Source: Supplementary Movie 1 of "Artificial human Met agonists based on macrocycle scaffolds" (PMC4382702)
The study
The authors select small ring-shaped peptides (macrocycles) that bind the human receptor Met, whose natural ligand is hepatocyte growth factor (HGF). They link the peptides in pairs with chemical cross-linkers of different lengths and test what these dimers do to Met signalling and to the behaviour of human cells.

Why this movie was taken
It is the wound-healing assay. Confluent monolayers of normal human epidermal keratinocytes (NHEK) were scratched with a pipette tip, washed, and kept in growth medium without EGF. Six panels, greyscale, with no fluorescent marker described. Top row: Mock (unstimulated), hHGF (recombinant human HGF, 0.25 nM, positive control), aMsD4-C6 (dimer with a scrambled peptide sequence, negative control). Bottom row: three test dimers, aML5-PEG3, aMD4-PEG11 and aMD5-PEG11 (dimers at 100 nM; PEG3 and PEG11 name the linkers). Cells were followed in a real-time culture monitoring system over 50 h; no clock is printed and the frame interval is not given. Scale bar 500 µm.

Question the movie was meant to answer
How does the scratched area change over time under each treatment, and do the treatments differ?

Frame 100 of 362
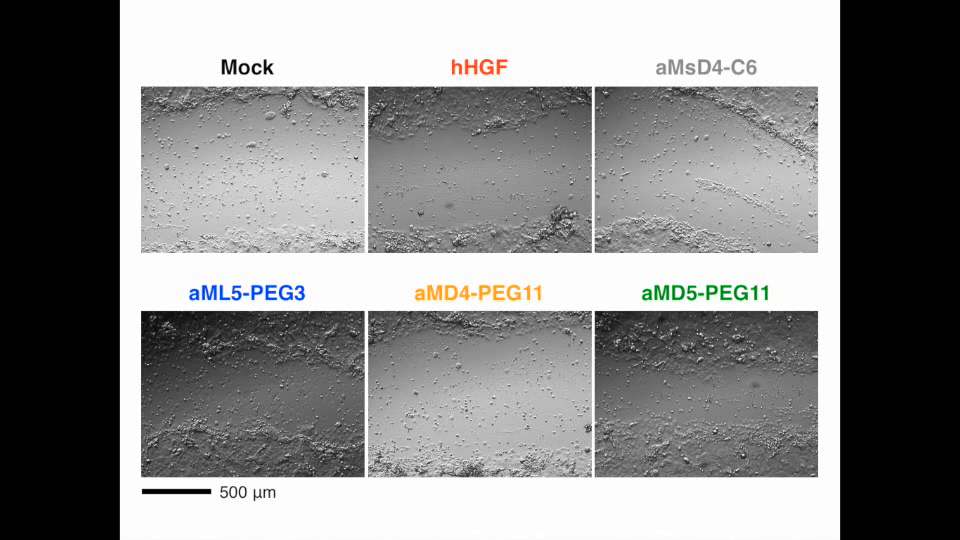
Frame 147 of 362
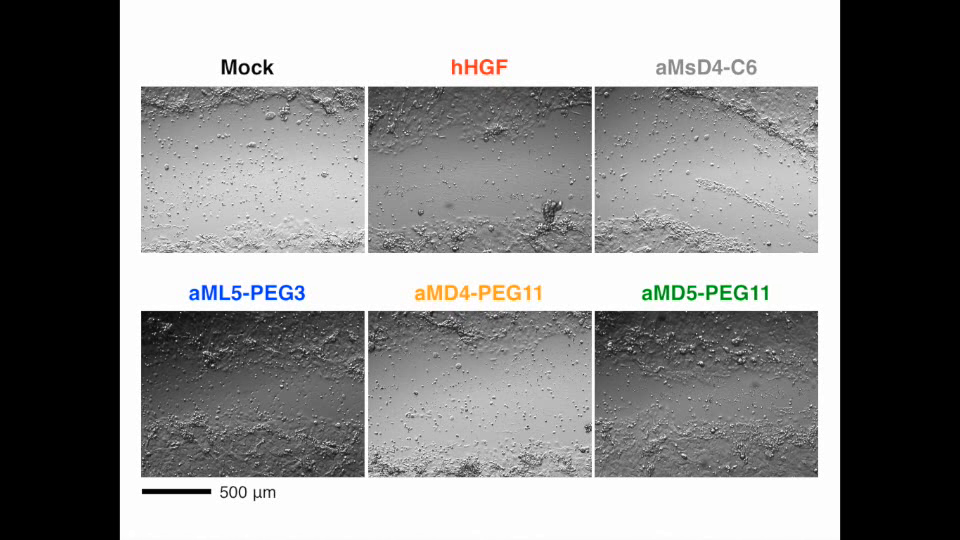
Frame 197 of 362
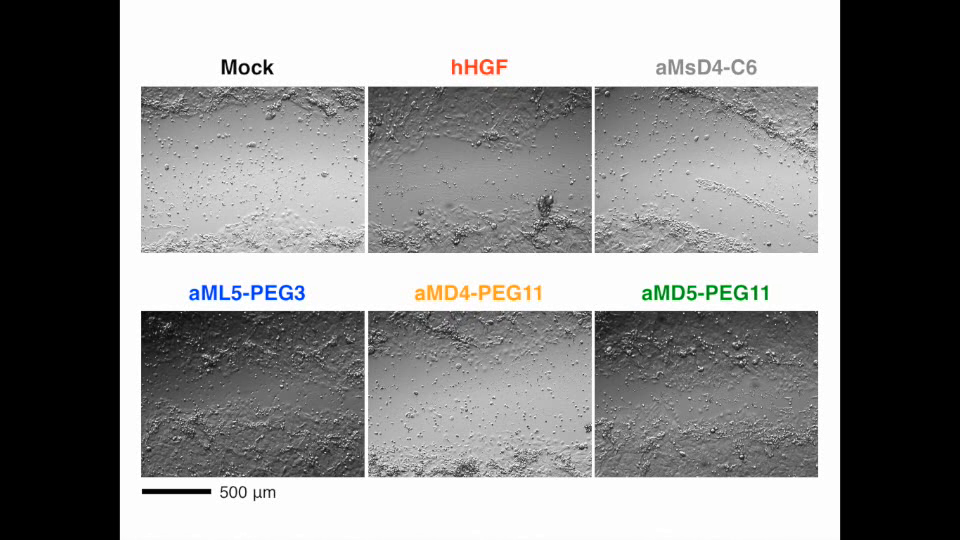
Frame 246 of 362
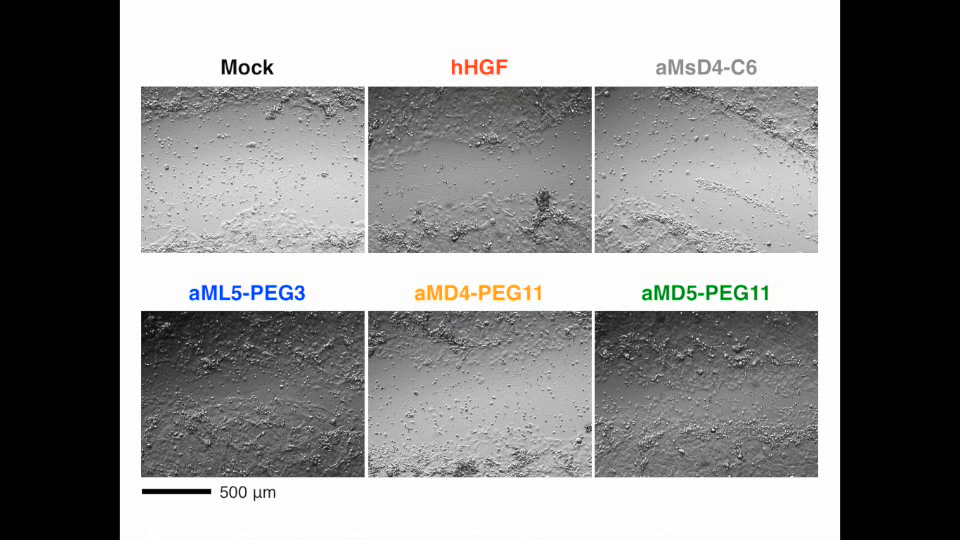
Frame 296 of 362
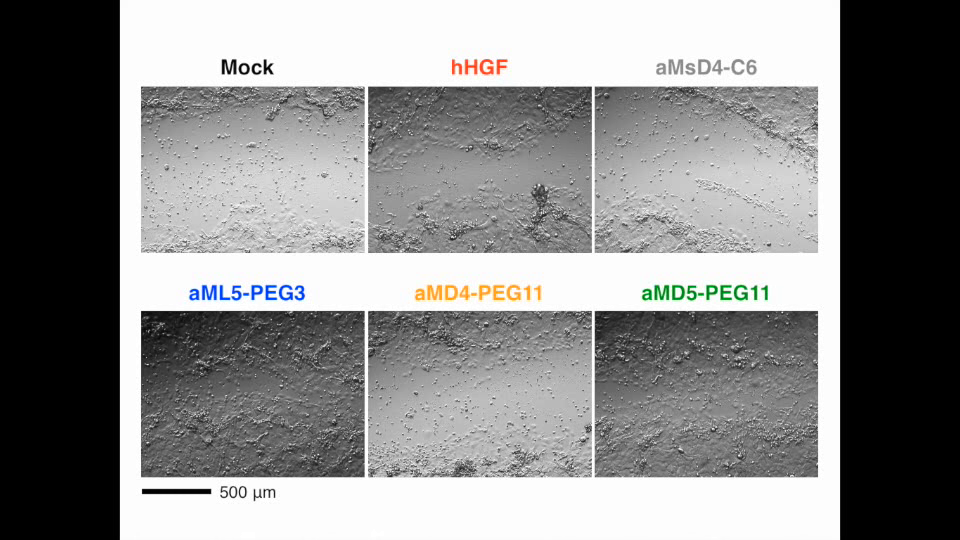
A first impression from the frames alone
Rough margin tissue breaks up and condenses into dark islands and cords while flat cells move out from it. Seen: a rather continuous bumpy margin in aMD4-PEG11 becomes separate dark islands with smoother flat cells between and beyond them. The lower hHGF ridge likewise gathers into branching cords. The ridges roughly keep marking the old wound edge as flat cells pass. Known: scratching piles up and damages cells, and keratinocytes that differ in adhesion or differentiation can sort from each other. Inference: two populations separate, either motile basal cells raking dead debris into heaps, or cohesive differentiating cells dewetting from migratory ones. The second would mean the growth signal acts on a subset and leaves a sorted, possibly stratifying population. The notes saw ridges lag but not that they fragment and compact.

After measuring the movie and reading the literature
Scratch-edge cell heaps break up as sheets move
Along scratched skin-cell layers, heaps of rough material break into more pieces and, at most edges, travel in the same direction as the nearby cell sheet, but they do not shrink in general, and whether they are dead debris or a separate kind of living cell cannot be told from this movie.

What cannot be tested comes first. The movie has one well per treatment and no viability or differentiation marker, so whether rough marginal material is dead debris or a distinct living population is undecided.

The break-up that the first reader saw is partly real. Counted as dark pieces after background correction, it increases between frames 40 and 362 at 12 of 12 margins. The largest piece shrinks only at the four Met-activated upper margins, against none of two control upper margins and none of six lower ones. The named lower ridges therefore gain pieces but do not lose their largest island. The upper-margin contrast fits a stimulus effect; it also fits greater sheet movement, or loss of the shadow at upper edges as the front leaves.

General condensation is not supported. Dark area rises at 9 of 12 margins and falls by 3-13% at three. Landmark pairs have median strains from -0.08 to +0.09 in eleven groups, although three early groups contain more shrinking than stretching pairs, and lower aMD4-PEG11 gave no usable pairs. Its main island was already dark before the claimed interval. One lower hHGF slab does visibly draw into an upright clump with cords, without a fall in thresholded area.

Do flat cells leave the heaps behind? At six margins heap windows move more slowly than flat tissue, notably lower Mock and lower scrambled, and also lower aMD4; at six they are faster, including both hHGF margins. Heaps move toward the gap at 11 of 12 margins. So transport in the sheet's direction is common, but lag is not a rule. An isolated bumpy strip in the scrambled gap stays unchanged (correlation 0.79), which suggests such material does not gather alone; it is one strip and may be dead.

I infer, at about 0.6, that surplus, loosened or injured cells are carried and pulled apart by the moving sheet. Low-calcium medium (0.06 mM) and dense plating fit this better than cohesive sorting, to which I give 0.13. My earlier reading that Mock also fragments clearly is withdrawn: it depended on the region measured.

The source paper measures closure. Figure 5c, enlarged, shows the heaps without comment in the passages read, and the supplement text has no keratinocyte scratch experiment. The nearest paper I opened, PMC3167843, reports delayed death in scratch assays; PMC7723264 shows motile keratinocytes passing obstacles. What is left is a description of heap transport and break-up in one movie, of low interest until wells are stained.

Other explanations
1. Retraction or roll-up of a living, partly detached flap: about 0.17; fits one site (lower-right hHGF, cords and aligned cells), not counted elsewhere.
2. Separation of adherent/differentiating from motile living cells (sorting or dewetting): about 0.13. For: upper-margin break-up 4/4 activated vs 0/2 controls; heap slower at 6/12. Against: heap faster at 6/12, dark area up at 9/12, static strip 1/1, 0.06 mM CaCl2, which by established knowledge disfavours cadherin junctions and stratification, though BPE adds some calcium. The cell identities were not tested.
3. Imaging: about 0.10 as main cause. Relief shading makes upper edges dark and lower ones bright, so break-up of an upper dark band may partly be loss of the edge shadow as the front leaves; ridges are cut by the field edge; bubbles cover margins until about frame 26. It cannot make tracked heaps move.
4. Raking of debris by motile cells: overlaps the best account; convergence appears only locally and is not consistent.

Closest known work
Nearest: PMC3167843 (passages opened): live/dead staining shows delayed cell death after a classical scratch, and sheets retract on denudation. Same injured margin; differs in cell system and no heap tracking in passages read. PMC7723264 (passages opened): mouse scratch wounds, motile basal keratinocytes bypass hair follicles while suprabasal cells are rather passive; differs as in vivo, different obstacles. PMC3774809 (passages opened): HGF-treated keratinocyte scratch with automated cell tracking, nothing on heaps in passages read. PMC4382702 (source, opened). PMC11908352 (epithelial active wetting), not opened, only a lead. Left as new: only the per-margin description of heap break-up and transport.

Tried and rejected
Withdrawn: that clear fragmentation occurs in Mock. In a narrow ROI the upper Mock band split (1969->1334 px, long axis 271->130), but in the wider ROI the largest piece grew (2072->2998), so that result depends on the ROI. Withdrawn: that dark area never shrinks (it falls at 3 of 12) and that heaps simply ride the sheet everywhere (they lag at 6 of 12). Fixed-ROI texture threshold and CV are confounded by cells filling empty area. Tissue-only texture CV changed inconsistently (lower aMD4 bottom strip 0.31->0.22, upper MD5 0.42->0.51). Lower-hHGF dark patch 866->141 was the clump leaving the ROI (536->935 in a larger one). Landmark tracking barely moved in aMD4 (upper median 2 px, 4 tracks) whereas window flow found 0.408 px per image there: the tracker loses fast patches. Flow SEMs treat overlapping windows as independent and flat windows are not matched for distance from the front. One well per treatment is shown.

